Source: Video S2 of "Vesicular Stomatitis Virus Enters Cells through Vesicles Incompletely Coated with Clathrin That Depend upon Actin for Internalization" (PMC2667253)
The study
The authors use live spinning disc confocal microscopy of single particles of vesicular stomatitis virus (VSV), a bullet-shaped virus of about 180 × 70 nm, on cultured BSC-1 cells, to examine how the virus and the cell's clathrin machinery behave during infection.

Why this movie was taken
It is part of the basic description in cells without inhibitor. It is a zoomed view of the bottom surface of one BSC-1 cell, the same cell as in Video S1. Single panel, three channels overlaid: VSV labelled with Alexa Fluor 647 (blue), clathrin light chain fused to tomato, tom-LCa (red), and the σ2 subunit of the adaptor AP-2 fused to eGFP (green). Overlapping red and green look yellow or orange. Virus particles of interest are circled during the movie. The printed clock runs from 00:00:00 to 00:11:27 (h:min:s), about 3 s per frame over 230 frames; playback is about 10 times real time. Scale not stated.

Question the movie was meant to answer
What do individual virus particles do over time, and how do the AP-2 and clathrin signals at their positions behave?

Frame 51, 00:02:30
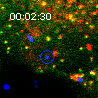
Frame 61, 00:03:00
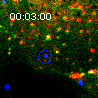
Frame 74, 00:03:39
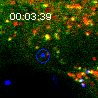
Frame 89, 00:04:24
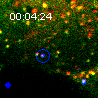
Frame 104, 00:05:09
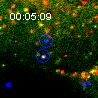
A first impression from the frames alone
Internalized virions appear to leave by one shared corridor, minutes apart. Seen: after losing its coat, the second virion crosses this strip at about 150-180 s. A virus signal, possibly the first virion, is in the same strip at 342 s (frame 115). A bright uncoated particle is there at about 429 s (frame 144). The third virion follows nearly the same line from about 546 to 666 s (frames 183-223). The notes treat these as separate journeys. Known: endocytosed virus is usually carried on microtubules. Inference: one stable microtubule bundle, or a docking area near these uptake sites, may carry successive virions over about eight minutes. Limits: two of the four identities are uncertain, and particles starting near each other and heading for the same cell centre would have similar paths anyway. The former margin virion moves inward along a different line, so not all virus uses this strip.

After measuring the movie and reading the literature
Four virions leave along one narrow strip
In one cell, four virus particles moved inward through a strip under a micrometre wide over about eight minutes, but neighbouring tracks pointing the same way would do this too, so a single shared track is not shown.

The tests that would settle this, a live microtubule label, nocodazole and more cells, cannot be run on this movie, and the one test that could be run does not require a shared track. What is confirmed is the observation.

After a virus-filled vesicle loses its clathrin coat it must travel inward. Of five virions followed moving inward here, four leave through one strip at the upper left: the second circled virion at frames 50-61, the first at 113-117, a margin virion at 137-147, and the third circled one at 182-223. The first virion's signal lies under the clock but is real by template subtraction; its identity, and the margin virion's long steps, are inferred. The margin virion pauses for three frames where the second virion had left 4.5 minutes earlier, then follows its line.

Headings agree within about 7 degrees and lateral spread shrinks from 0.84 to 0.38 um (scale inferred). Drift is too small to create this. Steps reach about 1-2.4 um/s, with pauses.

Several measurements speak against one track. The fifth virion, 4 um away, travels in the same direction on its own line. The strip resolves into two pairs 0.6-0.7 um apart, and the first virion shifts sideways at its end. Three of four virions already start nearly on one line. Simulated straight paths from the same starts are as tight in 2.5-14% of trials at 5-10 degrees of scatter. Speaking for re-use, wider scatter makes the strip unusual (P about 0.001-0.01), the third virion converges by about 0.8 um, and the margin virion retraces an earlier path. These P values are flattered because the direction was chosen after looking. Parallel tracks with a common direction explain most of it; microtubules and dynein are inferred, not seen.

Video S1, the same cell, shows three signals crossing one inner lane in about 2.7 minutes, one for only two frames, while other virus moves inward on other lines. The fields could not be registered, and three other movies were too sparse. There is no independent cell.

The paper reports directed motion after uncoating in over 70% of captured particles, citing these videos, but I found no comparison of routes in the text searched or in Figs 1, 7, 8 and S3. The nearest opened paper shows early endosomes making the same fast, nocodazole-sensitive inward runs. What remains new is a description of four virions in one cell, in a limited literature search.

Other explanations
1) One persistent bundle or junction re-used: about 20%. Seen for it: 1 pair (A, D) with D pausing within about 2 px of A's departure point 4.5 min later and following its line; C joining laterally; the S1 lane at x 35-50, y 144-156 at f121-125, f137-148 and f173-174. Against: two lines 0.6-0.7 um apart rather than one; B leaves; E uses another lane; in S1 other virus moves inward on other lines, e.g. (47,168) > (22,170) at f22-44 and a slow wanderer (33,164) > (22,161); n = 4, 3 s sampling, no track marker.
2) Geometric channel (thin lamella, organelle-free gap or actin arc): about 7%. No such structure is marked; E passes elsewhere.
3) Mislinking, drift or clock overlay: about 4%. Drift is small and B's signal is real, but the B and D links span 21-43 px per frame.
4) Surface movement of uninternalised virus: about 1% for A-C, which leave just after coat loss. More open for D, whose red/green at f143 could be a neighbouring pit.

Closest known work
Nearest opened: PMC3167862 (passages): GFP-Rab5 early endosomes make long inward dynein-dependent runs in fast bursts with pauses, lost in nocodazole. Same motion; no virus; passages read do not test route re-use.
PMC2667253 (source, opened): directed departure after uncoating; routes not compared.
PMC2904772 (passages): incoming VSV in endosomes; RNP release and M delivery do not need microtubules; fixed-cell end points.
PMC7872075 (passages): single PEDV particles on labelled microtubules; not successive particles sharing a route.
Not opened, search only: PMC2592694 (dengue tracking), PMC6362069 (PEDV on microtubules), PMC2749942 (kinesin-1 prefers a subset of microtubules).
Left as new: only the description that four VSV carriers in one cell used one narrow strip minutes apart.

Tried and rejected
Registering S2 onto S1 by template matching over scale, rotation and flip: best correlations 0.28-0.43 with inconsistent transforms, so paths could not be placed relative to the cell centre. Drift as a cause: rejected; the glass-stuck particle moves more than the cell texture and was not used as reference. Straight-path null for targets at 15, 20, 30 um and effectively infinity with 0-30 deg scatter: result depends on assumed scatter, so not decisive. S1's first visitor at (24,154) f40 was rejected as a lane user because it wandered there slowly. S3-S5 projections had too few exits.

